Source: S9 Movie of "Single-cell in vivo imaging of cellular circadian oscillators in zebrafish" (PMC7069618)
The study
The authors made a transgenic zebrafish line, Tg(nr1d1:VNP), in which the promoter of the clock gene nr1d1 drives a destabilised, nucleus-targeted Venus fluorescent protein (VNP), and use it to follow reporter expression in single cells of living larvae.

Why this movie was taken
It is one of six pineal gland data sets (LD fish 5) from larvae raised under 12 h light/12 h dark cycles. Green is VNP, reporting nr1d1 promoter activity. One fish was imaged from the dorsal side by two-photon microscopy every 12 h, at lights-on (whole dpf values) and lights-off (half values), and freed between sessions. Seven image stacks sit side by side, left to right: 3.5, 4.0, 4.5, 5.0, 5.5, 6.0 and 6.5 days postfertilization. Movie frames appear to step through depth, not time, so age is compared across panels; depth direction, z-step and scale are not given. The slanted black borders probably come from 3D alignment of the stacks.

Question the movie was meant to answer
How does reporter signal in pineal gland cells compare between ages and between the two times of day, and do cells differ from one another?

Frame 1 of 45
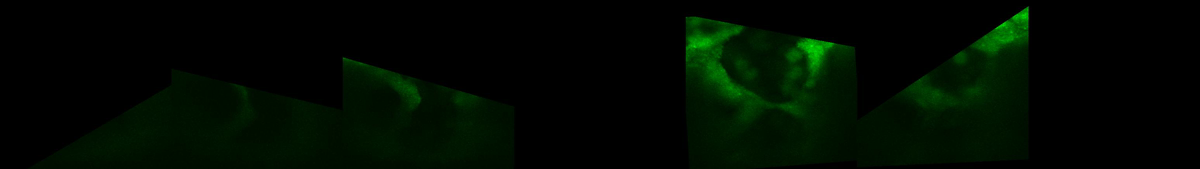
The zebrafish pineal gland is a light-sensitive clock organ at the dorsal midline of the forebrain, containing photoreceptors, projection neurons and supporting cells. In its clock cells, Clock–Bmal complexes activate E-box genes, including *nr1d1*, *per* and *cry*. Per and Cry proteins then repress that activity, while Nr1d1 represses *bmal1*, and light sets the timing of the loop. Venus made from the *nr1d1* promoter enters the nucleus and, being destabilised, is degraded fast enough for its level to follow the recent balance of synthesis and loss. Comparing lights-on with lights-off in the same larva can therefore test for a daily swing on top of any developmental rise, and for differences between cells.

At this end of the stacks, individual clock cells are only beginning to appear. At 5.5 dpf, bright diffuse tissue encloses a darker space holding several soft rounded bodies, probably nuclei coming into focus, and at 6.0 dpf one such body lies in the corresponding dark space. At 3.5–4.5 dpf the tissue is dim, with only a curved band at the two later ages. The diffuse signal is probably partly surface autofluorescence. The 5.0 and 6.5 dpf panels have no tissue at this plane, so their darkness does not mean the promoter is off, and no day–night comparison is justified yet.

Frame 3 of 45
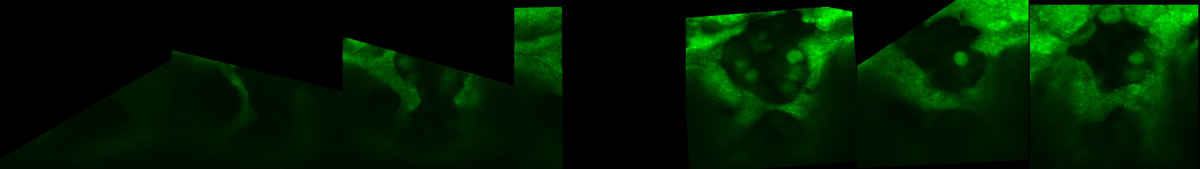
Individual cells reporting *nr1d1* promoter activity are now becoming readable, and they already differ from one another. At 5.5 dpf, the faint bodies in the dark space sharpen into compact round spots, as expected for nuclei filled with VNP. One is much brighter than its several neighbours. A bright nucleus also lies in a similar place at 6.0 and 6.5 dpf, so it may be the same cell followed across three sessions. Unequal brightness could reflect differences in promoter output, clock phase or cell type, but also how centrally the plane cuts each nucleus.

At 4.5 dpf only dim rounded bodies appear between the arms of the border tissue, while 5.0 dpf shows just a strip of tissue. That border is mottled and lacks distinct nuclei; it may be autofluorescent pigment cells around the clear window over the pineal, a guess. With planes and tissue coverage still unequal, a day–night difference cannot be judged.

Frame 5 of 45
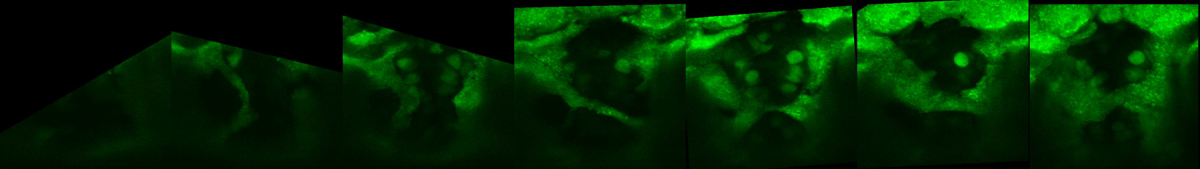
More clock cells now come into view, and their reporter levels clearly differ. At 4.5 dpf the dim bodies sharpen into several separate, moderately bright nuclei between the arms of the border tissue, so *nr1d1* promoter output is already detectable in multiple cells at that age. The 5.0 dpf stack now contains the pineal window, with one distinct nucleus and only faint neighbours. A possible counterpart to the bright cell at 5.5, 6.0 and 6.5 dpf may therefore also be visible at 5.0 dpf, though its identity is unproven.

In these planes, the two lights-off stacks at 4.5 and 5.5 dpf show more nuclei than the lights-on stacks at 5.0 and 6.0 dpf, but the bright cell does not follow that order. It is near best focus at 5.5, 6.0 and 6.5 dpf, and it is roughly a third brighter at 6.0 dpf (lights-on) than at either lights-off age. This cell may have a different phase or a shallower rhythm from its neighbours. The wider count is less secure, because 6.5 dpf, also lights-off, shows few nuclei here and unequal depth could explain the pattern. At 4.0 dpf a rounded body appears beside the curved band; 3.5 dpf remains uninformative.

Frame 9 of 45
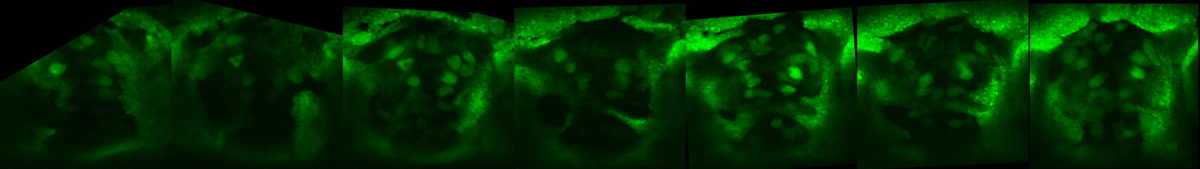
The pineal clock cells now hint at a daily swing in *nr1d1* promoter output. At all four lights-off ages the plane shows clear nuclei: 3.5 dpf now has several, one especially bright, while 4.5 and 5.5 dpf have many. At the lights-on ages, 4.0 and 5.0 dpf have few, dim nuclei; 6.0 dpf has more, but most are weaker than those at 5.5 dpf. Border tissue stays bright at 5.0 and 6.0 dpf, so poor signal collection alone does not easily explain the dim nuclei there. Probably VNP accumulates through the day and is degraded overnight, although depth matching is still uncertain.

Cells also differ within each age. At 5.5 dpf the brightest nucleus is now a different, neighbouring one, and the bright cell at 6.0 dpf has passed out of the plane. Many nuclei are elongated and surround a darker centre, consistent with pineal photoreceptors arranged around a lumen, though cell type is unmarked.

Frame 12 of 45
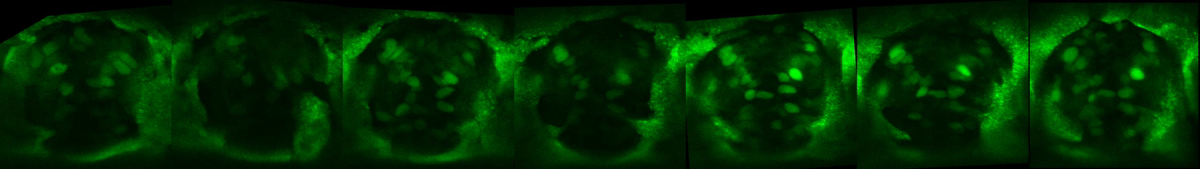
The pineal's clock cells now support a day–night swing in *nr1d1* output more strongly, because similar groups of nuclei can be compared across ages. At 5.5 and 6.0 dpf, a row of elongated nuclei near the centre and two bright nuclei on opposite sides form much the same pattern, so these planes are probably close in depth. Most matching nuclei are dimmer at 6.0 dpf (lights-on), consistent with VNP being lost overnight faster than it is made.

The cells do not all fall to the same level. One of the flanking nuclei stays bright at 6.0 dpf and has a likely counterpart at 6.5 dpf, while at 5.0 dpf the one on the other side stands out among faint neighbours. Such cells may have a higher baseline or a different phase.

The gland at 4.0 dpf remains nearly dark beside several nuclei at 3.5 dpf and many at 4.5 dpf. Higher lights-on output at 6.0 than at 4.0 dpf suggests a developmental rise too, though the dimmer border at 4.0 dpf leaves weaker signal collection possible.

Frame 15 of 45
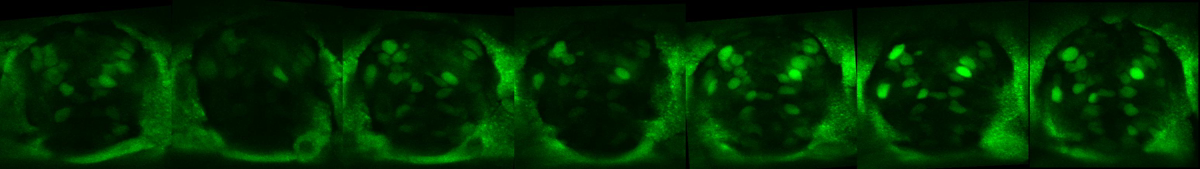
The pineal's clock cells do not all share the same overnight drop in *nr1d1* output. Two nuclei near one edge of the gland, together with one across the midline, form a recognisable trio at 5.0, 6.0 and 6.5 dpf, with likely counterparts at 4.5 and 5.5 dpf. The upper nucleus of the edge pair is near best focus at both 5.5 dpf (lights-off) and 6.0 dpf (lights-on), and it is about 15% brighter at 6.0 dpf. The lower one is also brighter at 6.0 dpf, though at 5.5 dpf it is still coming into focus. Within the central row the change is mixed: the nuclei on the cross-midline cell's side are dimmer at 6.0 dpf, while the brightest nucleus at the other end is not. The brighter cells may have a later phase, slower VNP loss or a developmental rise that outweighs a shallow rhythm. This qualifies my earlier day–night reading.

At 4.0 dpf, one elongated nucleus has sharpened in a position like the trio's cross-midline member, so the gland is not uniformly silent. The rest stay faint, against many clear nuclei at 3.5 and 4.5 dpf, so the swing still fits most cells.

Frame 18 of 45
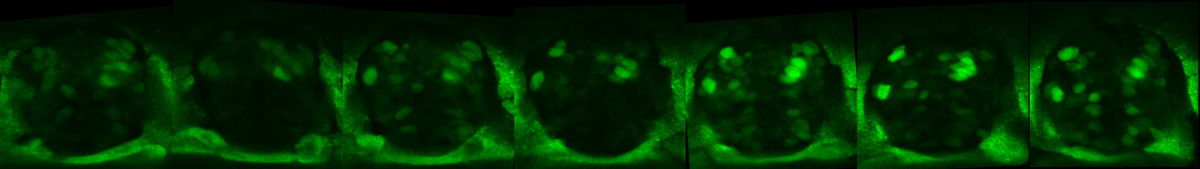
Many of the cells with strong *nr1d1* output sit close together, and at 6.0 dpf (lights-on) they keep their reporter signal while most neighbours are weak. The trio's cross-midline member proves to have close neighbours: at 5.0, 5.5 and 6.0 dpf, adjoining nuclei come into focus beside it as a tight cluster. The cluster is brighter at 5.5 than at 5.0 dpf in this plane, but several of its nuclei are still entering focus at 5.0 dpf. At 5.5 and 6.0 dpf its brightest nuclei approach the top of the display range, so their similar look cannot show whether they changed overnight. Shared lineage or cell type might explain the grouping, but neither is marked.

The edge pair can be judged better, because both nuclei have now passed through focus at 5.5 and 6.0 dpf without reaching that limit for long. At best focus each is about 15% brighter at 6.0 dpf, so part of the lower nucleus's excess was depth, but a smaller excess at lights-on remains.

The rest of the gland still fits a daily swing: 3.5, 4.5, 5.5 and 6.5 dpf (lights-off) retain more visible nuclei across the gland, whereas 4.0 dpf shows one clear nucleus among faint ones.

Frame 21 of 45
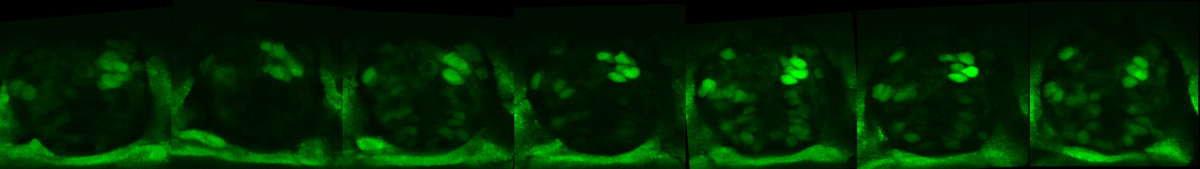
The gland's strongest *nr1d1*-reporting cells form a cluster on one side that can now be recognised at all seven ages, and their output does not follow the simple lights-off peak. At 4.0 dpf four or five cluster nuclei come into focus, so more than one cell is reporting at that lights-on session, when most of the gland is faint. The 5.0 dpf cluster has also sharpened and approaches 5.5 dpf, with several nuclei far above the rest of the gland. At 5.5 and 6.0 dpf the brightest cluster nuclei fill the display range, so these two ages cannot be ranked. The cluster looks weaker at 6.5 dpf in this plane, but its nuclei are still brightening there as the planes advance, so this need not be a drop in output.

Elsewhere, elongated nuclei flanking the dark centre are clear at 4.5, 5.5 and 6.5 dpf, but weak at 6.0 dpf and nearly absent at 4.0 and 5.0 dpf. This supports overnight VNP loss in most of these cells. At 6.0 dpf, the lower edge nucleus gives way to two abutting nuclei, so it has a dimmer close neighbour.

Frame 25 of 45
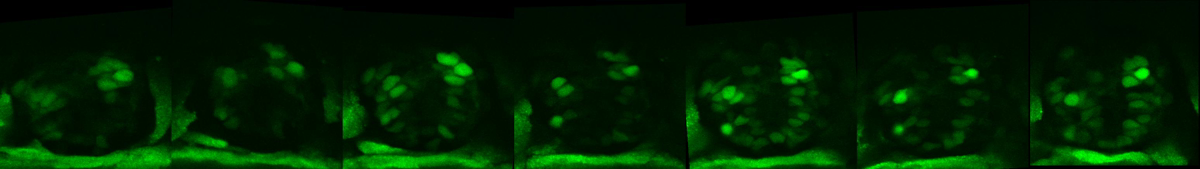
Strong *nr1d1* output at lights-on is not confined to the one-sided cluster. Across the dark centre, a round nucleus brightens at 5.5, 6.0 and 6.5 dpf as it enters focus, and a second, lower one does so at 5.0, 5.5 and 6.0 dpf. The upper one is at or near best focus at all three ages and is brightest at 6.0 dpf (lights-on), by about 15% over 5.5 and 25% over 6.5 dpf. At 5.0 dpf, a pair lies in a position like it. These cells probably have a higher baseline, shallower rhythm or later phase, and shared location alone cannot explain the exceptions.

The best-followed cluster nucleus has now passed through focus at the first four ages, and it shows no clear lights-on dip: its peak is nearly equal at 3.5 and 4.0 dpf, then higher at 4.5 and higher again at 5.0 dpf. From 5.5 dpf on it reaches the top of the display range, 6.5 dpf included, so later swings there are hidden. A developmental rise with little daily swing would fit.

The other cells now outline the lumen-like centre more completely. Their nuclei are clear at 5.5 and 6.5 dpf, dimmer in a recognisable matching arc at 6.0 dpf, and faint at 5.0 dpf, strengthening the case for overnight VNP loss in most cells.

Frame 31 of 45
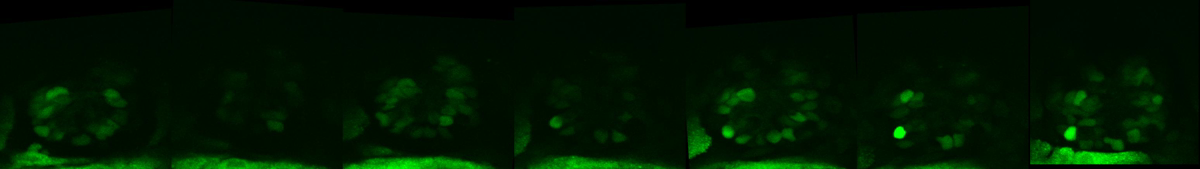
One clock cell opposite the cluster departs strongly from the common lights-off peak. Its likely counterparts at 5.0 and 5.5 dpf brighten and then fade as the planes pass through them, so their peaks can be compared with less concern about depth, and a dimmer nucleus does the same in a similar place at 4.5 dpf. The peak rises from 4.5 to 5.0 dpf and again to 5.5 dpf, with no dip at the lights-on age. At 5.5 dpf it touches the top of the display range; at 6.0 dpf (lights-on) it stays there over more planes and outshines the rest of the gland, so it is probably brighter still, by an unknown amount. At 6.5 dpf the counterpart is only now reaching its best focus, just under that limit. A developmental rise with a shallow or late-phased rhythm would fit.

Most other cells keep the daily pattern. At 3.5 dpf, nuclei sharpen into a nearly complete ring around the lumen-like centre, resembling those at 4.5 and 5.5 dpf, so many cells already drive *nr1d1* by then. At 4.0 dpf only one nucleus is distinct, and at 5.0 and 6.0 dpf the ring is reduced to a few nuclei, consistent with overnight VNP loss. The cluster is leaving focus, so its fading is not regulation.

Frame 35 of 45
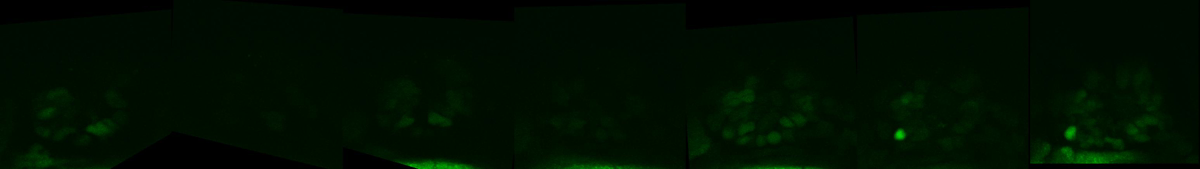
One exceptional clock cell, lying opposite the cluster, keeps a different day–night balance from its neighbours. At 6.0 dpf (lights-on) its nucleus far outshines a faint gland. At 6.5 dpf (lights-off) its likely counterpart still leads, but by less, because many surrounding nuclei are clearer. The 6.5 dpf nucleus has now passed its peak, which barely touched the top of the display range, whereas the 6.0 dpf nucleus filled that range over several planes. Its reporter is therefore probably no higher at lights-off, the reverse of most neighbours, so *nr1d1* output seems to swing less, or later, in this cell.

The fading here is not promoter shutdown. At 6.5 dpf nuclei and border tissue dim together while nuclei largely keep their outlines, so signal is probably being lost with depth or near the stack's end.

Other cells still fit overnight VNP loss: parts of the ring persist at 3.5, 4.5, 5.5 and 6.5 dpf, whereas 4.0 and 5.0 dpf are almost dark. That darkness may only mean signal below detection.

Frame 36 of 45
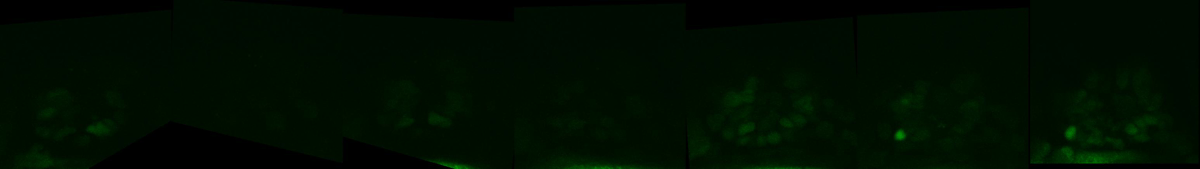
The clock cells at the lights-on ages are low in *nr1d1* reporter rather than silent. With this weak signal amplified, several faint rounded bodies, probably nuclei, appear at 5.0 dpf, a few fainter ones at 4.0 dpf, and many at 6.0 dpf. The darkness I described at 4.0 and 5.0 dpf was therefore partly a detection limit. Overnight loss probably leaves a small remnant of VNP, or the promoter keeps a low basal output.

The lights-on signal appears to rise from 4.0 to 5.0 to 6.0 dpf, and the lights-off signal is stronger and in more nuclei at 5.5 and 6.5 than at 3.5 and 4.5 dpf. Both series fit a developmental rise carrying a daily swing, although unequal depth could contribute.

No regulatory change is visible across this step: at 6.5 dpf the exceptional nucleus, its neighbours and the border dim together while keeping their outlines, as expected from continued signal loss through the stack.

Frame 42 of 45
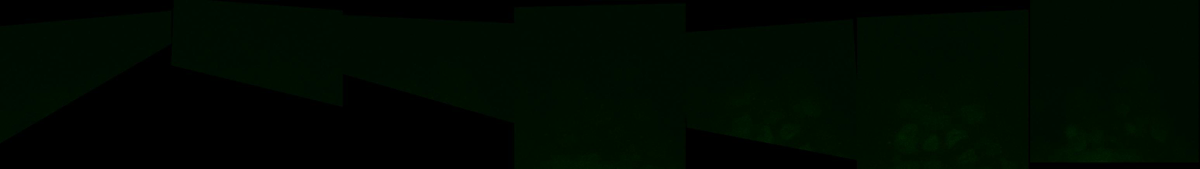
At the deep end of the gland, one group of clock cells shows little difference in *nr1d1* reporter between 5.5 dpf (lights-off) and 6.0 dpf (lights-on). A lower row of three nuclei with others flanking a darker centre forms nearly the same pattern at both ages. Shallower cells were brighter at 5.5 dpf, but these nuclei end about equally bright. They may lose less VNP overnight, or a developmental rise may offset the loss, although the higher background at 6.0 dpf and loss of signal with depth could also narrow the gap. At 5.0 dpf, faint bodies in a similar arrangement are probably dimmer counterparts, which favours a rise with age.

At 4.0 dpf two nuclei sharpen and then fade as the planes pass through them, confirming low but real reporter in some cells at lights-on.

The disappearance of nuclei at 3.5–4.5 dpf is not promoter shutdown: they leave focus and the aligned stacks run out of tissue.

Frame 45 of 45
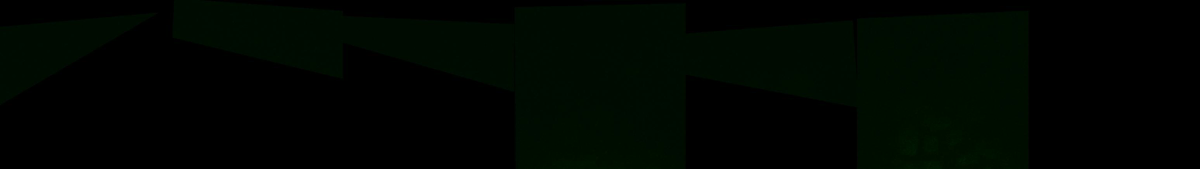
The deepest clock cells still in view, at 6.0 dpf, carry *nr1d1* reporter at lights-on, so overnight VNP loss leaves a readable pool in them. Their nuclei keep sharp outlines almost to the last plane, and one briefly shows a darker core, possibly a nucleolus that excludes VNP. The slow dimming is loss of focus and signal with depth. No rhythm is visible here, because the 5.5 dpf row is cut off by the alignment border and the 6.5 dpf stack fades, then ends.

The near-equal 5.5 and 6.0 dpf signal I described is weaker evidence than I suggested: flanking nuclei at 5.5 dpf fade sooner, so those planes were probably offset in depth.

Across the whole stack, most cells fit higher reporter at lights-off and lower at lights-on, on a probable developmental rise, while a few stay strong at lights-on. Two samples a day in one fish cannot separate their phase, amplitude and baseline.

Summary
Pineal clock cells drive *nr1d1* through Clock–Bmal, which Per and Cry repress. Destabilised Venus therefore reports the recent balance of promoter output and reporter loss. The movie steps through depth, so the biological times are the seven ages. At 3.5 dpf (lights-off) many nuclei already report, including a ring around a lumen-like centre. At 4.0 dpf (lights-on) most are faint. The ring is clear at 4.5 dpf, weak at 5.0, strong at 5.5, reduced at 6.0 and somewhat clearer again at 6.5. This alternation suggests that VNP accumulates during the day and is lost overnight faster than it is made. Signal at matching times of day also tends to be stronger at later ages, probably a developmental rise, although the border tissue brightens too and signal collection may differ between sessions. The strongest cells behave differently: a one-sided cluster and several cells on the opposite side keep rising or stay high at lights-on. Fading at the deep end reflects focus, signal loss and stack boundaries, not promoter shutdown.

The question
The movie answers this partly. Most pineal cells appear to carry more reporter at lights-off than at lights-on: compare 4.5, 5.5 and 6.5 with 4.0, 5.0 and 6.0 dpf in frames 9, 21 and 35. Leaving out the ten strongest peaks, the next thirty in the gland average about 25, 19, 36, 26, 48, 34 and 37 units above local background from 3.5 to 6.5 dpf. The ten strongest average 57, 52, 76, 83, 100, 114 and 95, a rise with little daily swing, and some reach the display limit from 5.5 dpf on. Cells therefore clearly differ. Whether they differ in phase, amplitude or baseline cannot be told from two samples a day in one fish. The study's companion movies help: another light–dark fish (S10) shows a similar alternation outside its strongest cells, while a constant-dark fish (S19) mostly rises with age, with only a small dip at 5.0 dpf among its weaker cells. This suggests that the light cycle strengthens the swing and the rise does not need it, but one fish per comparison is little evidence, and clock-driven and direct light effects remain unseparated.

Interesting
First, the strongest cells form a compact cluster on one side at all seven ages (frame 21), and S10 shows a similar bright stack beside the centre. It might be a shared lineage or cell type. The parapineal is less likely, because its cells migrate out of the pineal to one side [PMC4958332], the left [PMC9780773], whereas this cluster lies within the gland's outline. The asymmetry is clear; its identity is a guess. Cell-type markers and lineage tracing would test this.

Second, several bright cells are higher at 6.0 dpf (lights-on) than at lights-off on either side: the upper edge nucleus, its lower partner and the upper cell opposite the cluster peak about 15% above 5.5 dpf and 10–35% above 6.5 dpf, each compared at its own best focus. The deeper cell that dominates frame 35 probably does the same, but the display limit hides its true level. A late phase, slow VNP loss or a rise that levels off could explain them. I am fairly confident of the direction, less so that each is the same cell across ages. Hourly imaging with a constant nuclear reference, an unsaturated range and photoconversion tracking would separate these options.

Third, nuclear shape does not mark which cells swing: cluster nuclei are about as elongated as those of the strongly swinging ring, while the deep exceptional cell is round. Rhythm amplitude may still depend on cell type. Photoreceptor and projection-neuron markers, combined with per-cell time courses, would test it.

